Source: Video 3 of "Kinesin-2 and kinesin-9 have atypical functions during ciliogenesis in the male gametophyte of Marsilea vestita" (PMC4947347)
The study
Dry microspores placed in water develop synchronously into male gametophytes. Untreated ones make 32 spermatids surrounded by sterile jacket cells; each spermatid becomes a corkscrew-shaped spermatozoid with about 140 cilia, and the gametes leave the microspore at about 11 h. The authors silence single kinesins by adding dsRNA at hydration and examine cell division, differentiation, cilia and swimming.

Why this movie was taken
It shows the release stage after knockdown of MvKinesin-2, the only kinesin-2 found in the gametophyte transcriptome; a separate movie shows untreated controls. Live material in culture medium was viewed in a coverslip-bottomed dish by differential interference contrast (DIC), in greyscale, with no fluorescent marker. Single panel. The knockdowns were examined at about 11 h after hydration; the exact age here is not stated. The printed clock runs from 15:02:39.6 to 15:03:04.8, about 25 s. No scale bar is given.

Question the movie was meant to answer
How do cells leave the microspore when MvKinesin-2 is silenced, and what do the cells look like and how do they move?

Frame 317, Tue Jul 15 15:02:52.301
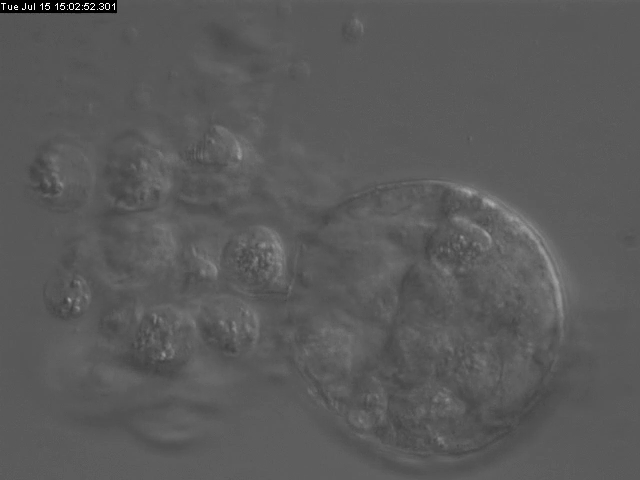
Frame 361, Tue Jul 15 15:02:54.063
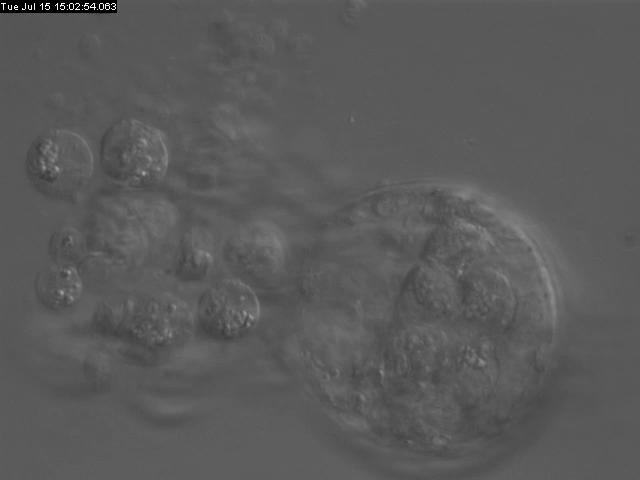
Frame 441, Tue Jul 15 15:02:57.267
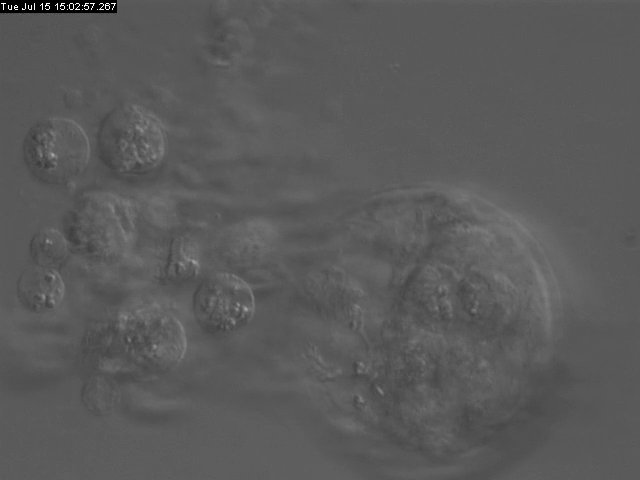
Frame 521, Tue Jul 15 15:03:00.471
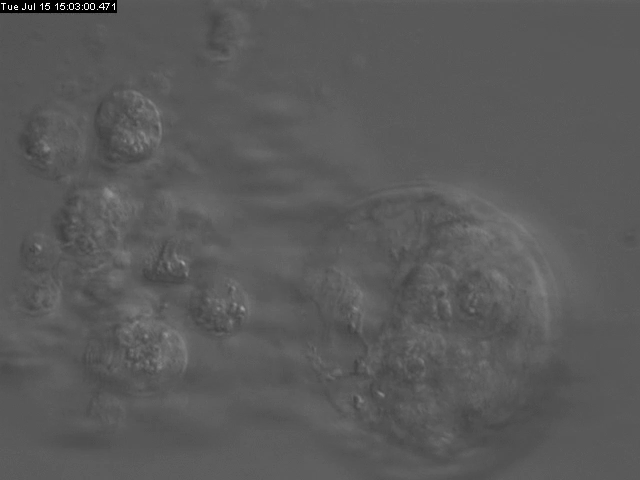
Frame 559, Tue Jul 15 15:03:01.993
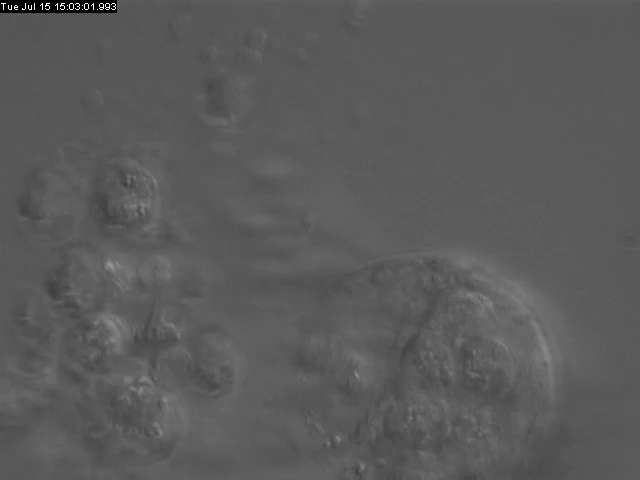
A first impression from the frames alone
Retained cells may be a second, unopened spermatogenous cluster and not random leftovers. Seen: after the burst, the outlet side of the spore looks smooth and largely empty. An oblique, continuous boundary separates it from a group of rounded granular cells that hold together to the end. Established: the Marsilea male gametophyte makes its 32 spermatids as two groups of 16, each enclosed by sterile jacket cells. Inference: one group may have opened and emptied while the other stayed sealed, so the stall could mark the limit of one compartment and not exhausted pressure. Granular cells also lie below the pair, so this split is not proven.

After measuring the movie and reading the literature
Half the spore empties, half stays put
In the one kinesin-2-silenced fern spore filmed, cells on the outlet side stream out while about seven cells behind a border that was already there hardly move; they may be the second of the two sperm-cell groups, but whether they are sealed in is not shown.

The tests that would decide this, a wall stain, a focus stack, nuclear counts and longer filming, cannot be run on this movie. Whether the retained cells are sealed in is therefore untested, and everything here rests on one spore.

A Marsilea male gametophyte makes 32 spermatids, and the source paper says control gametes emerge as two clusters of 16. The first reader asked whether here one cluster left while the other stayed closed.

The structure is real. An oblique edge crosses the spore, and about seven rounded granular bodies stay packed behind it; none was seen to leave in frames 323-629. Two corrections are needed. The edge is already present at about frame 41, so emptying does not create it. And the outlet side is not clean: at least one cell and several small bodies stay there. Both cells that could be followed out began on the outlet side.

Motion gives the best evidence. In frames 181-259 local structure is scrambled on the outlet side (first-to-last correlation 0.22-0.32) and kept on the retained side (0.84-0.89). Moving the hand-drawn line shows the step peaks within 10 px of it in both windows tested. At equal distance from the outlet, 120-140 px, the two sides still differ: 0.38 against 0.79, and 0.40 against 0.63 in the earlier window. Distance alone does not explain that.

Other measurements go against a complete partition. Beyond 160 px from the outlet the sides barely differ, on few pixels. Below y360 the step is inconsistent between windows, and below y395 it is absent. No separate wall is resolved; much of the line is outlines of neighbouring cells at different depths.

Two units in the upper two-thirds of the spore is a fair inference. That they are the two spermatogenous groups is a further one, helped by the control packet, by a coherent packet of large knockdown cells in Fig. 5b, and by rough counts of seven in and 8-10 out. That the second is sealed is only possible.

No other movie opened shows a spore emptying. Fig. 4c-2 appears to print this same spore with the retained cells visible, but the paper describes only single-cell exit. Seven searches found no account of staggered release. I give a still-packed second group 0.45, a residual pack without a compartment 0.35, and cells held by failed cytokinesis 0.13. With 25 s of film, retention may only be delay, and nothing ties it to kinesin-2.

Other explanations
1. Packed cells far from the opening, no compartment; the line is the front of the remaining pack. About 0.35. For: line follows cell outlines; stragglers on the outlet side; no clear step at the greatest matched distance or below y360. Against: edge precedes the later ejections; step at equal distance 120-140 px and centred on the line.

2. Cells held by incomplete cytokinesis or uncleared walls, regardless of group. About 0.13. For: the paper reports failed cytokinesis and unclear divisions, and Fig. 5b shows adherent large cells. Against: no reason for one straight border; could act together with the main explanation.

3. Retained bodies are mainly jacket or prothallial cells. About 0.05. Against: large, granular, central; the paper puts jacket cells near the wall.

4. Focus or shading artefact. About 0.02. Against: persists through focus and stage changes.

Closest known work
Nearest: PMC4947347 (source, passages opened). Same movie; already gives two groups of 16 in controls and single-cell exit in the knockdown. Left as new: only that, in this one spore, exit is one-sided and stops at a border that was there beforehand.

PMC3205038 (passages opened): Marsilea; precise division pattern and no cell movement during development. Supports fixed positions; passages returned do not cover release.

PMC13338035 (passages opened): Ceratopteris, 32 spermatids per exposed antheridium, cap-cell rupture. Same kind of organ, separate antheridia.

PMC11132054 (passages opened): moss antheridium burst driven by hydrostatic pressure. Same kind of release, one chamber.

Seven searches found no account of one Marsilea group leaving before the other. Older Marsilea anatomy papers did not appear in these searches, so the absence is weak.

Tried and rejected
Focus artefact: rejected. Edge created by emptying: rejected, present from frames 33-41. Outlet side fully emptied: rejected, stragglers remain. Hand-drawn line chosen to give a step: rejected for y215-360, moving the line shows the step peaks at it. Distance from the outlet alone: not sufficient at 120-140 px, but not excluded beyond 160 px. A border spanning the whole spore: not supported, fails or is inconsistent below y360. Distinct wall: sought in averages at eight focus intervals, not resolved apart from cell outlines.

